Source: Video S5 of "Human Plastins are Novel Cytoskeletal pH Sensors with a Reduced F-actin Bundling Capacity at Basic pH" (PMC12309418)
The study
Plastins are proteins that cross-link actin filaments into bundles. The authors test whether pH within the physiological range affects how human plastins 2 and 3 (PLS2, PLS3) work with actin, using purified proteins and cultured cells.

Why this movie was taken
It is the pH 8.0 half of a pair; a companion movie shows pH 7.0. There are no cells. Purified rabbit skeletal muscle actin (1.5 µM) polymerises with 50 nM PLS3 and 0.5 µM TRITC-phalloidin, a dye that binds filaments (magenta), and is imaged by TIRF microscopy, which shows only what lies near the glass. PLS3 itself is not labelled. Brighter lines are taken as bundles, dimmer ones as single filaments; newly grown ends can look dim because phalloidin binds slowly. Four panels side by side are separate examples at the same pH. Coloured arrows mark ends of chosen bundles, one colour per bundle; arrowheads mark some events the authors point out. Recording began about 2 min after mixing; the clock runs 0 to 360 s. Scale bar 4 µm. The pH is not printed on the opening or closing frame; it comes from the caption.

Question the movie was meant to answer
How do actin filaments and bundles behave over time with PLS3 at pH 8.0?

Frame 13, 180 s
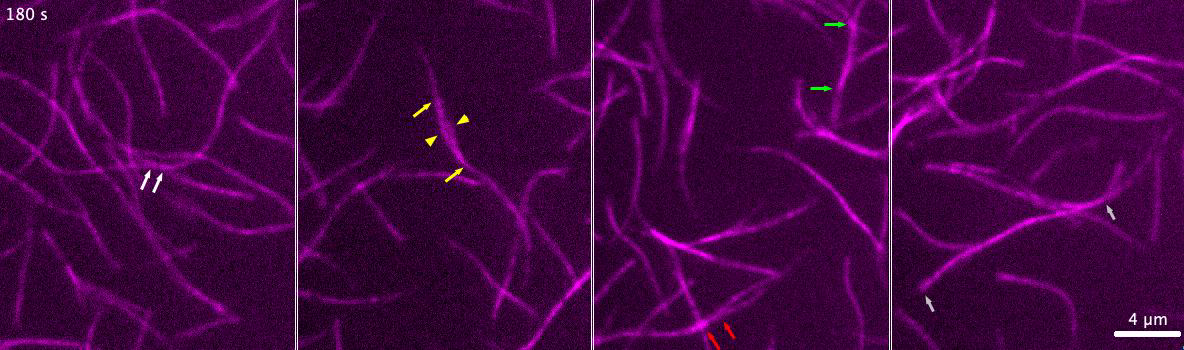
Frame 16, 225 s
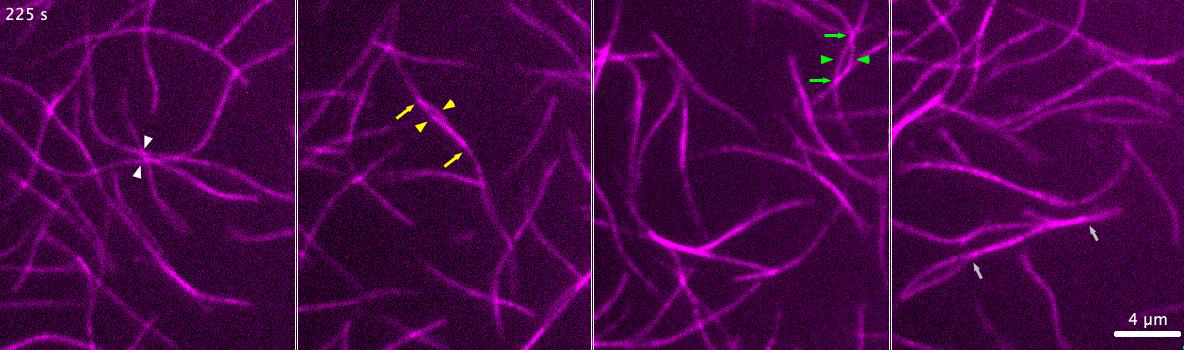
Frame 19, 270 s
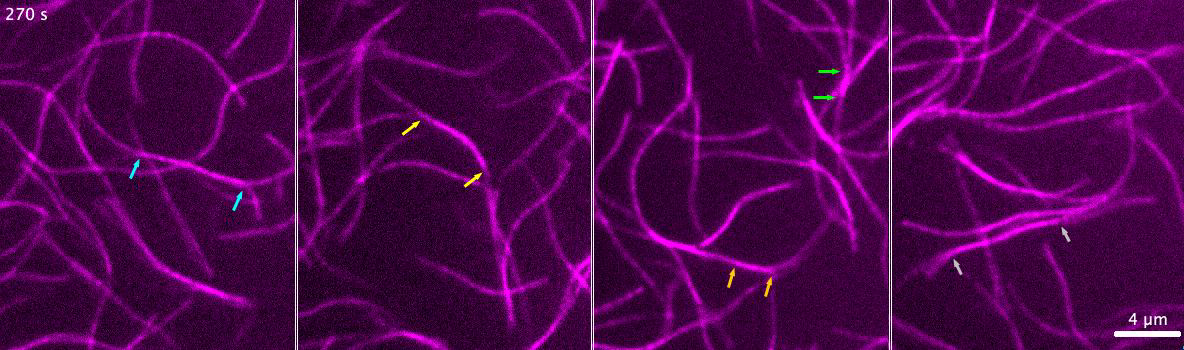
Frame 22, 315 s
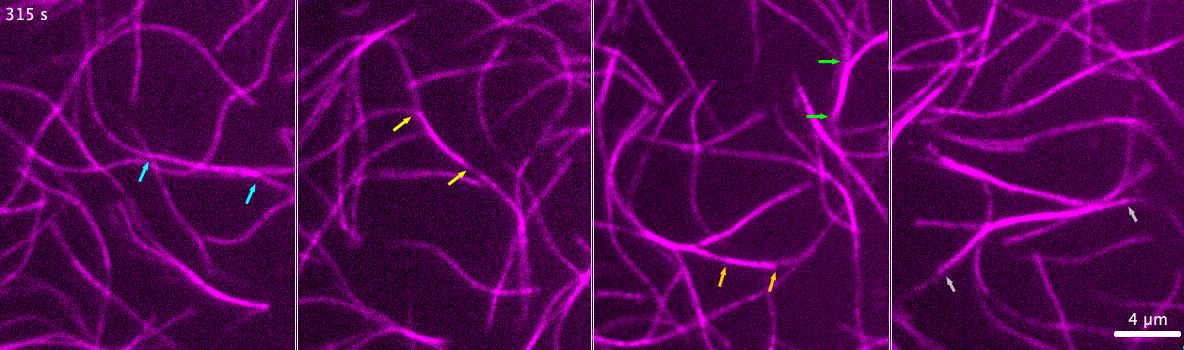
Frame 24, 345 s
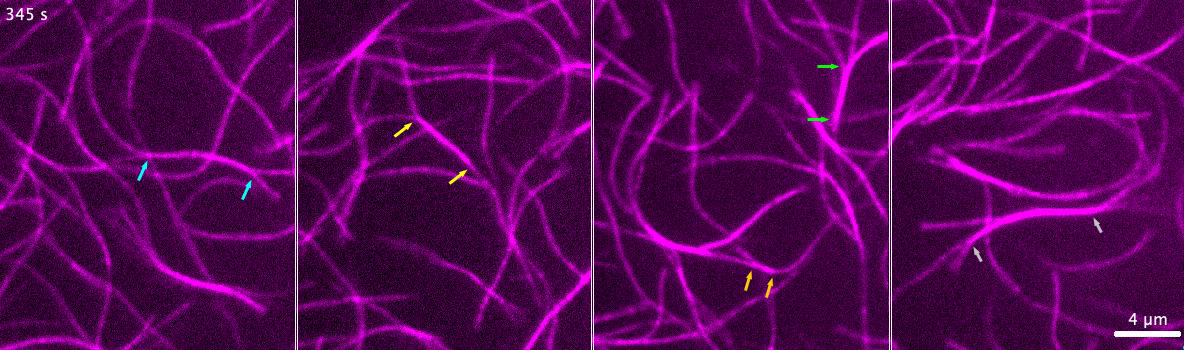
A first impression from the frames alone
A gap between the two filaments appears to travel along the bundle and leave at one end. Frames: the arrowheads lie nearer the pair's upper end at 225 s, past the middle at 240 s and close to the lower end at 255 s; at 270 s the pair is compact, bright and curved. Inference: this may be one moving defect, with PLS3 bridges releasing ahead and re-forming behind, not random breathing. If the two filaments were cross-linked with unequal contour length between bridges, the extra length would form a bulge that can only relax by migrating to an end. That would also explain a gap bounded by joined ends and its disappearance after reaching the end. Independent gaps at successive sites would look the same at 15 s sampling.

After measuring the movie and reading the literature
Gap between two actin filaments shifts, then reopens
In one pair of actin filaments held together by plastin 3 at pH 8, a small gap sits further along the pair in three successive snapshots and then shuts, but gaps were open before and reopen nearer the middle afterwards, so the snapshots do not show one gap travelling out of the end.

The test that would settle this, imaging faster than 15 s with labelled plastin, cannot be run on this movie. What follows concerns one filament pair.

Plastin 3 ties actin filaments side by side. The authors report that at pH 8.0 such bundles keep unzipping and rearranging, while at pH 7.0 they hold. The first reader asked whether a gap in the marked pair travelled along it and left at the end, like trapped slack.

I straightened the pair and measured strand separation along it. The gap lies about a third of the way down at 225 s, near 0.63 at 240 s and 0.72 at 255 s, and is absent at 270 s. The 255 s gap falls just under my threshold. With 5 px uncertainty in each joint the order holds in 88% of trials, and the last peak is still 1.17 µm from the lower joint. It is not seen leaving.

The wider sequence weakens the travelling reading. Bounded gaps appear in 6 of 14 frames. One was open at mid-length at 180 s, and weaker widening sat at 0.59 at 210 s before the gap at 0.32 at 225 s. Fifteen seconds after the closed frame at 270 s, the pair opened to 0.69 µm, its widest, and it was open again at 300 and 330 s. Three downward positions end the six-frame series in 17% of shuffles, and steps are no smaller than chance, though six points give little power. Abutting open regions from 225 to 255 s remain in favour of movement.

The slack idea predicts one strand longer than the other. They differ by 0.02-0.09 µm in about 4 µm, with changing sign: the reader's own refuting test, limited to mismatches above about 0.1 µm.

The gaps are real. The same fit on four pH 7.0 bundles in Video S4 passed the threshold in 2 of 84 bundle-frames; sampled frames of Videos S1-S3 showed no moving gap. One pair cannot carry a pH claim; that rests on the authors' Figure 1G-I.

Repeated opening and closing at varying places is the best account, at about 75%. Plastin release and return is inferred. A single gap moving for 30 s is given 12-15%. Bundle theory describes long-lived defects, with braids that diffuse along the bundle; I found no printed case of a travelling gap in an actin pair. The unzipping itself is already in the source paper.

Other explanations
(1) One mobile gap moving down from 225 to 255 s and closing before the lower joint: about 15%. For: order 0.32, 0.63, 0.72 and abutting open regions. Against: a 17% chance order, a jump of about 1.2 µm between two frames unseen, last step uncertain, last peak 1.17 µm short of the joint, reopening at 285 s.
(2) Trapped-length bulge that relaxes only by reaching an end: about 3%. Against: strand lengths equal within error with changing sign, and a larger gap 15 s after the closed frame. A mismatch under about 0.1 µm is not excluded.
(3) Twist or out-of-plane lift, so that the two strands are seen apart only in places: about 5%. For: the view is two-dimensional and the pair is mobile. Against: separations of 0.5-0.7 µm at 285 and 330 s.
(4) Display, arrow or fitting artefact: about 2%. Gaps are visible in the pixels, arrows were masked, and the fit passes threshold in 2 of 84 pH 7.0 bundle-frames.

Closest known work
PMC12309418 (passages opened): nearest; same pair and same unzipping events. Left over: only the position of the gap along the pair, which does not establish travel.
PMC8271738 (passages opened): theory; bundles hold long-lived loops, braids and dislocations, and braids diffuse along the bundle. Closest to the reader's idea; differs in being theory, worked out for three-filament braids, not an observed two-filament gap.
PMC9478642 (passages opened): structure of T-plastin (PLS3) bridges in two-filament bundles; no live gap dynamics in the passages read.
PMC12086090, fascin bundle flexibility (not opened; search result only).
Searches in checks returned no observed travelling gap in an actin pair.

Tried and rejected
A two-strand fit with free amplitudes locked onto background shoulders and gave false gaps in closed frames; replaced by strands of limited brightness ratio. Single-filament checks in S5 were unreliable. Noise resampling gave tiny errors that ignore hand-set joints, so I added a joint-error test. One S4 control bundle was too few; three more were added, giving 2 positive frames where the first had none. Panel 4 of S5: the grey-marked bundle splays and re-joins at about 210-270 s but has several filaments and no trackable single gap.

